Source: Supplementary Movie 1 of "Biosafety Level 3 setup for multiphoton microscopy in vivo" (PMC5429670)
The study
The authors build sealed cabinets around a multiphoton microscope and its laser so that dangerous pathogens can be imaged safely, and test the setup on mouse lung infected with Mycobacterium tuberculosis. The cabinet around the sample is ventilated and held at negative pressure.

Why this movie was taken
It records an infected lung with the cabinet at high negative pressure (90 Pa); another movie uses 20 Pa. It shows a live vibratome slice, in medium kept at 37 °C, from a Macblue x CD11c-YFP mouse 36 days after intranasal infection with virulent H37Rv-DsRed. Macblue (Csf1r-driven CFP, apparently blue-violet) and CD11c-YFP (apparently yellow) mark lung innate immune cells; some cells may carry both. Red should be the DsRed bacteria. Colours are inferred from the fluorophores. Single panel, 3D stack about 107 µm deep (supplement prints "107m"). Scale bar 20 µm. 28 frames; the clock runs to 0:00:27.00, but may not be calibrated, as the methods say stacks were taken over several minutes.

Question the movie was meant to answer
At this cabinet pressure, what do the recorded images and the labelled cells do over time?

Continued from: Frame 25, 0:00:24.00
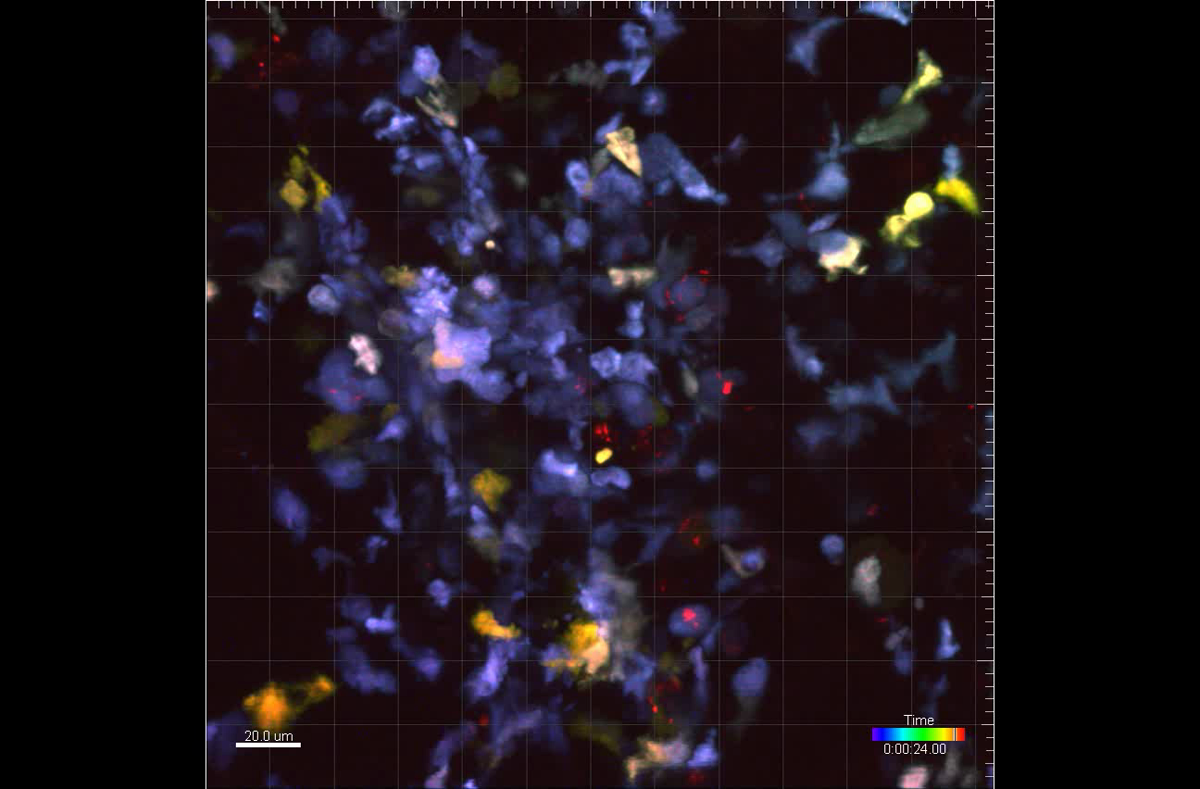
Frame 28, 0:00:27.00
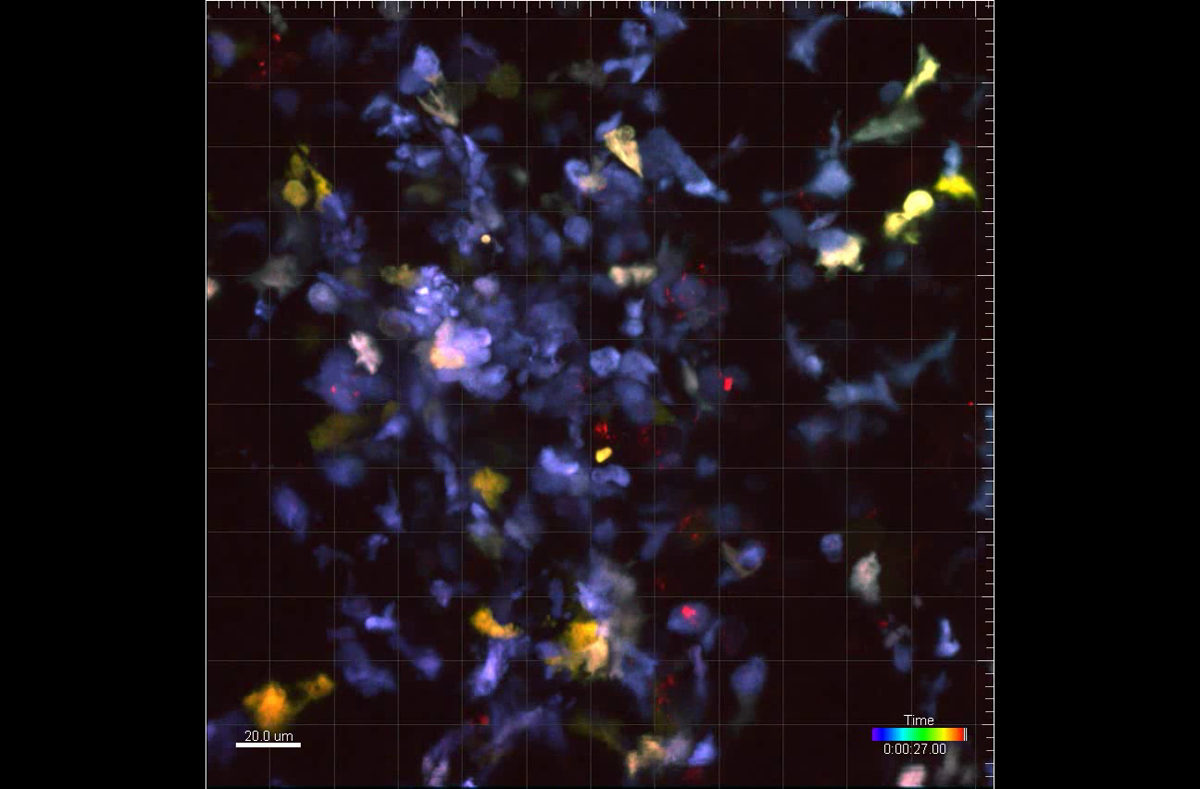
Phagocytes are still reshaping in the final frame, and a YFP-containing cell or protrusion is probably advancing against a CFP-positive neighbour. Above the aggregate, the weakly YFP-positive band becomes less distinct while a small patch at its far end steadily widens beside the CFP ring, which opens into a hook. Cell contents flowing forward along the band would explain this, although overlap in depth could mimic contact.

In the aggregate, the double-positive cell's angular margin breaks into rounded lobes without the cell travelling, consistent with blebbing or ruffling. The textured CFP cell above it develops small bright spots, perhaps folded membrane or early fragmentation. At the infected site to the right, bacilli along the border of the faint round body stay where they were, as does the group just beyond it, which weakens slightly; a few faint spots change inside the bodies. Bacilli that keep their places are probably held by cells or matrix rather than drifting free.

Across the movie at 90 Pa, the tissue stays trackable and phagocytes keep changing shape, but few migrate far. Some may be dying. Without the 20 Pa comparison, these behaviours cannot be attributed to pressure.

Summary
Chronic tuberculosis fills the lung with phagocytes that surround and engulf *M. tuberculosis*, often without sterilising it. In this slice, a CFP-dominated aggregate, probably part of a granulomatous lesion, stays anchored while individual cells remodel.

By 0:05, a YFP-rich cell at the infiltrate's edge has rounded up, and isolated round CFP-positive cells have dimmed. Many of these are faint or gone by 0:12–0:20, and one breaks into lobes by 0:12, as a dying cell would. Between 0:12 and 0:20, a double-positive cell in the aggregate spreads, extends a projection and withdraws it, then becomes lobed by 0:27. Most branched cells to its right hold their positions.

Bacilli stay mostly in confined clusters. In the large round cell they are obvious at 0:00, then fade where they lie and are gone soon after 0:08. The host loses its CFP and, more slowly, its YFP throughout, and is almost lost at 0:27, leaving the pale inner body behind. Killing, host leakage, bleaching and movement out of depth remain unresolved. The clock advances one unit per frame, so it counts stacks and does not give real time; the companion movies' clocks advance roughly 50–90 s per frame.

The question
The movie answers this partly. At 90 Pa the tissue remains trackable: the aggregate, YFP-rich chain and branched cells are recognisable from 0:00 to 0:27, with bulk displacement of only about a micrometre. Phagocytes keep reshaping (0:05, 0:12–0:20, 0:27), which suggests that at least some remain alive, but few visibly migrate far. From other work, interstitial CFP cells in healthy lung explants also move slowly and are often arrested while extending protrusions (PMC4521583).

The CFP signal falls by about two-fifths overall, most steeply at first and in round cells, whereas several YFP-rich cells stay bright. Bright CFP cells end at about half their starting brightness here, about nine-tenths in the two 20 Pa movies, and about seven-tenths in uninfected lung. Visible DsRed falls by roughly 60% here and at least as much at 20 Pa, so loss of bacterial signal is not special to 90 Pa. The greater CFP loss cannot be assigned to pressure: these are single movies with unknown laser power and display scaling, and bleaching, slicing stress and depth shifts could contribute. Without a calibrated clock or tracks, motility cannot be measured.

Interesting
The pale body in the large round host may be a second phagocyte, because it keeps its brightness from the start and changes shape while the host around it fades to almost nothing. A nucleus or vacuole of the host should fade too. It could be clearing a dying macrophage, or merely overlie it. Confidence is moderate for a separate cell, low for clearance; optical sections with membrane and nuclear dyes would test it.

Bacilli just right of the aggregate, spread over roughly 12 µm at 0:00, are reduced to a focus about 3 µm across by 0:06 and stay compact, near a faint round CFP-positive cell. Their visible area falls by more than half in that time, so outlying bacilli fading or leaving the imaged depth may explain more than gathering by a phagocyte. Confidence is moderate for the smaller focus, low for mechanism; 3D tracking with a lysosome marker would help.

Round CFP-positive cells fade while many branched neighbours persist, so rounded cells may be more vulnerable to death. A round cell also fades beside steadier neighbours in uninfected lung, so neither infection nor this slice is needed. Confidence is low because they began brightest, making fading conspicuous. A viability dye, CFP bleaching controls and matched 20 Pa slices would separate death, bleaching and pressure.

